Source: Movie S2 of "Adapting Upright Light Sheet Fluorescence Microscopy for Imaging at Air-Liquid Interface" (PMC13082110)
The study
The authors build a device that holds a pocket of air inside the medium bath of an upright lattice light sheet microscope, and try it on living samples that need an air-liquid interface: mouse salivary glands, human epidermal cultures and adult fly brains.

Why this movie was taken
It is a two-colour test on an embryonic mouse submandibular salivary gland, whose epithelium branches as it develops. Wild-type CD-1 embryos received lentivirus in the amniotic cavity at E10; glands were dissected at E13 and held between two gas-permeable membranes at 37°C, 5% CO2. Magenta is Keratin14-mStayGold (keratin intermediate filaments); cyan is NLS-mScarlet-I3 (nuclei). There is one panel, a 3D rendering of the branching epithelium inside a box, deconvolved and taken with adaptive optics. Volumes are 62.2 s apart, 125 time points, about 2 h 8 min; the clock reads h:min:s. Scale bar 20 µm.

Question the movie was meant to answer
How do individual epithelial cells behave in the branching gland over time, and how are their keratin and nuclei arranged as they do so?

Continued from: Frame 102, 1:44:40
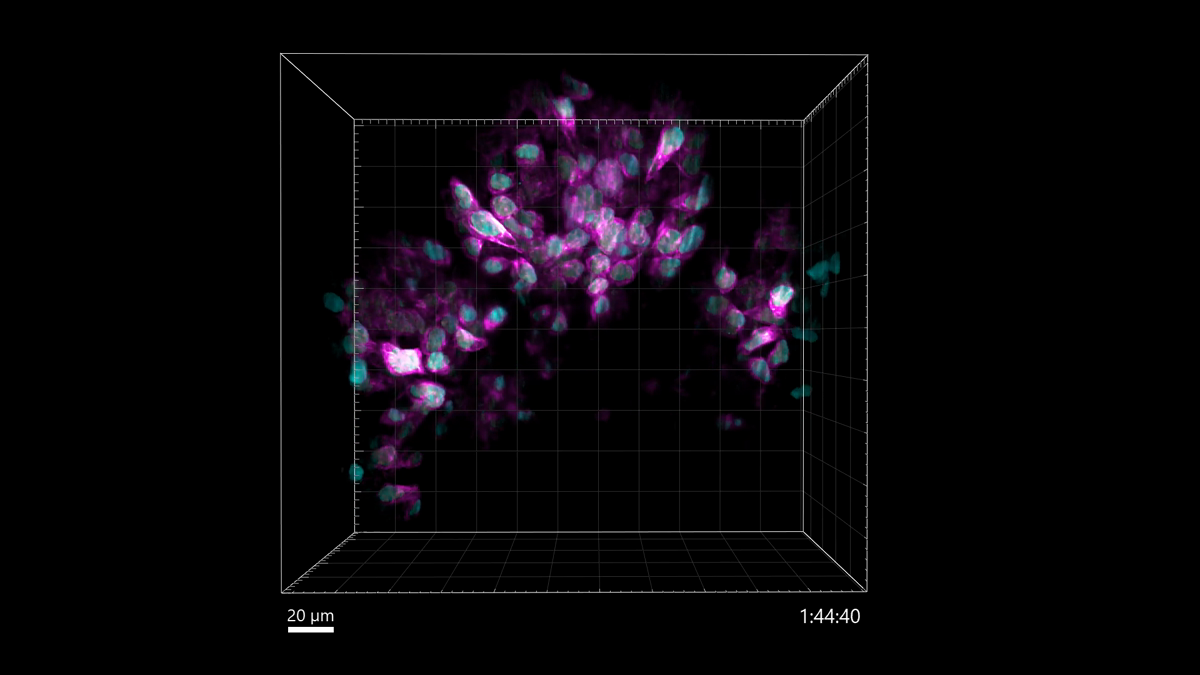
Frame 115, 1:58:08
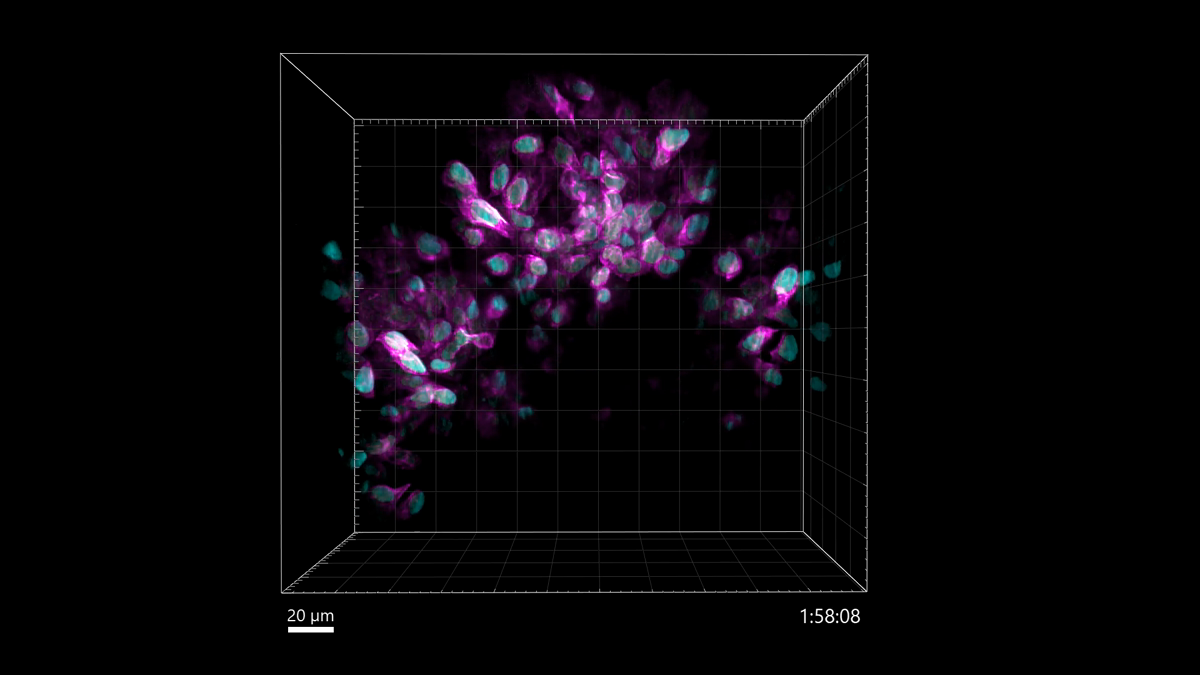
The central bud's two remaining mitotic candidates appear to divide, and their keratin cages rebuild. In the upper cell, bright branched keratin condenses across the middle by 1:49; between about 1:51 and 1:54 the cell pinches into two keratin-outlined bodies, the inner one larger and richer in NLS reporter than the outer. The mid-bud cell keeps its keratin arcs until about 1:50, loses them by 1:54, then narrows and separates into two hazy bodies with keratin brightening on their facing sides by 1:57, as the first divider's daughters did, though crowding partly hides the lower one. From reporter dispersal to cleavage takes about 26-27 minutes in both, against about 22 in the first.

On the flank, the strongly labelled cell retracts much of its inward keratin tail, while its outer neighbour advances about 8 µm, up to 3 µm of it with the bud, and becomes a fuller oval. Both fit rear retraction during outward movement.

In the adjacent cluster, the bright block lengthens and resolves into two end-to-end nuclei without reporter dispersal, supporting packed neighbours over fusion. Nearby, a cell's keratin-rich lobe, already present at 1:45, narrows into an arm ending in a rounded, almost NLS-free knob by about 1:55. At 1:57-1:58 a thin tongue of NLS signal enters the arm, so this is probably a protrusion the nucleus is starting to follow.

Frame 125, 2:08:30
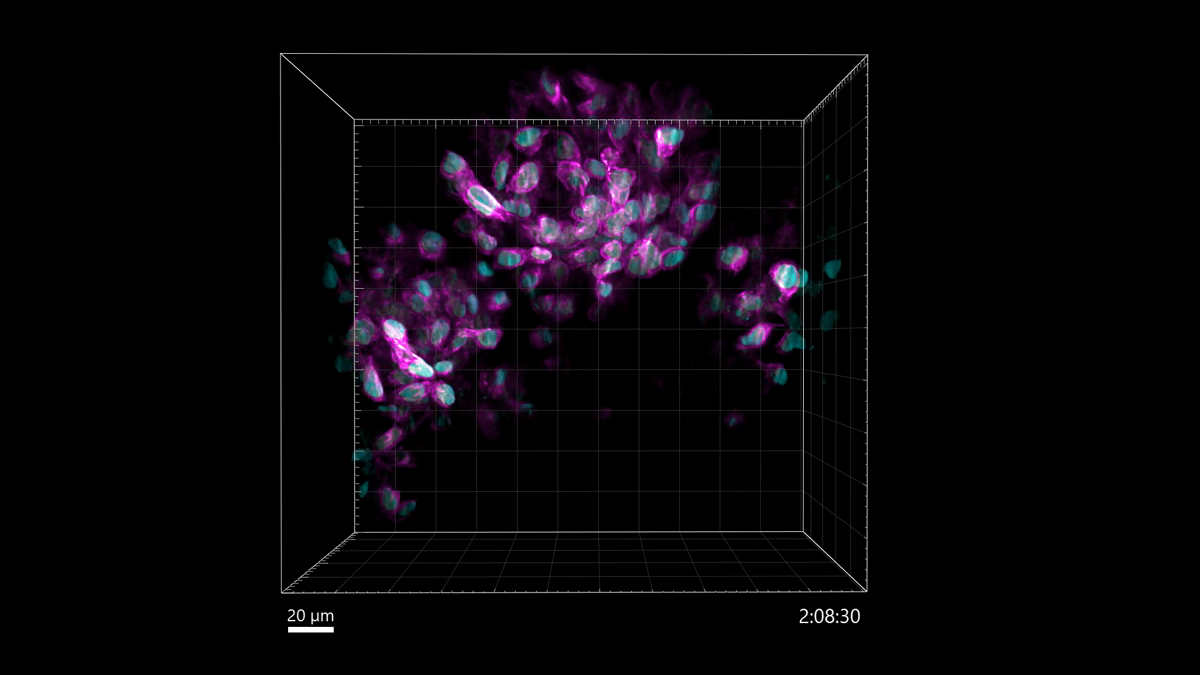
A cell in the adjacent cluster passes its nucleus through a narrow keratin-lined arm. From 1:58 the NLS tongue reaches the knob; by about 2:02 the nucleus is an hourglass, continuous from the old body through the arm; and by 2:06 the arm has emptied. The knob's NLS signal rises more than threefold as the body behind loses about half, and a compact nucleus now sits roughly 10 µm farther along, trailing keratin. The continuous hourglass shape and opposite changes argue strongly for one nucleus squeezing through over about 8 minutes. Actomyosin probably drives the passage.

Beside it, the two end-to-end nuclei part from about 10 to 20 µm with keratin strands stretched between them, so these neighbours may remain attached.

In the central bud, the upper divider's two products differ: the inner one keeps a bright nucleus, while the outer one loses roughly a third of its NLS signal and becomes a small keratin-rimmed knob on a beaded stalk. It may be dying, a fragment left by an unequal division, or sinking out of clear view.

On the bud's flank, the strongly labelled cell and its outer neighbour shift only about 4-5 µm, roughly half of it with the whole bud, their keratin tails still pointing inward. Two cells along the lower edge flatten into line with the surface. No new mitosis is clear. Across two hours, keratin stretches and recoils with moving cells and reorganises in dividing ones, while the bud keeps its form.

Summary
Salivary end buds grow as a motile epithelium inside a stable outline. In other work, outer cells grip the matrix, dip inward to divide and return to the surface. Here, central-bud cells changed neighbours throughout, stretching, narrowing and rounding. Keratin caged their nuclei and often trailed as tapered processes (clear by 0:33) that later shortened or recoiled, probably under actomyosin forces, which are unlabelled.

Three cells passed through the same sequence: NLS reporter dispersed (about 0:57, 1:25 and 1:29), keratin gathered into spots and then a central patch or ring, that patch dispersed, and the cell split 22-27 minutes after reporter dispersal (about 1:19, 1:52 and 1:56). The first pair rebuilt compact, NLS-rich nuclei. In the second pair only the inner product did; the outer became a small, NLS-poor keratin knob by 2:08. Crowding obscures the third. In the adjacent cluster, a nucleus squeezed through a keratin-lined arm between 1:58 and 2:06.

The central bud also shifted by about 27 µm in projection and its neighbours by about 20 µm, so raw "outward" distances include collective growth or drift. Individual migration remains after subtracting it: the strongly labelled elongated cell moved about 24 µm relative to the bud between 0:33 and 1:53.

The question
The movie answers partly. Epithelial cells move and deform individually while the bud keeps its form, because neighbours change relative positions between 0:00, 0:33, 1:07 and 2:08. In interphase, keratin surrounds the nucleus and is often drawn into a tail on one side (0:33, 1:07, 1:32). During apparent mitosis, the NLS reporter disperses and keratin gathers centrally (1:02-1:15, 1:32), then rebuilds around daughters, brightest on their facing sides (1:26, 1:57).

Mosaic labelling, overlap in the rendering and the lack of membrane, matrix or chromosome markers leave boundaries, surface attachment and some daughter identities uncertain. Motion in depth is not measured, so full migration speeds need registered three-dimensional tracking.

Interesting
1. Keratin forms central patches or rings in all three apparent mitoses and disperses 2-10 minutes before cleavage. It may disassemble and regroup around the spindle, or the reporter may aggregate; reversible keratin granules are known in dividing mouse blastocyst cells [PMC4355630]. I am confident of the change, less of its cause. One product ends as a knob on a beaded stalk at 2:08, so that division may have failed or led to cell death. Chromosome and tubulin labels, a caspase reporter and endogenous keratin 14 staining would test this.

2. A nucleus follows a keratin arm (1:45-2:08): the lobe and arm form first, and the nucleus passes as an hourglass in about 8 minutes. Keratin may line or brace the path. Confidence in the passage is high, in keratin's role low. A membrane label, myosin inhibition and keratin 14 loss would help.

3. Clusters shift unequally: the central bud moves most, while the lowest cells of one neighbouring cluster move least. This could be growth, mesenchymal pulling or tissue settling. I am confident of the displacement, not its origin. Mesenchymal labelling, matrix-bound beads and proliferation or contractility inhibitors could separate these.

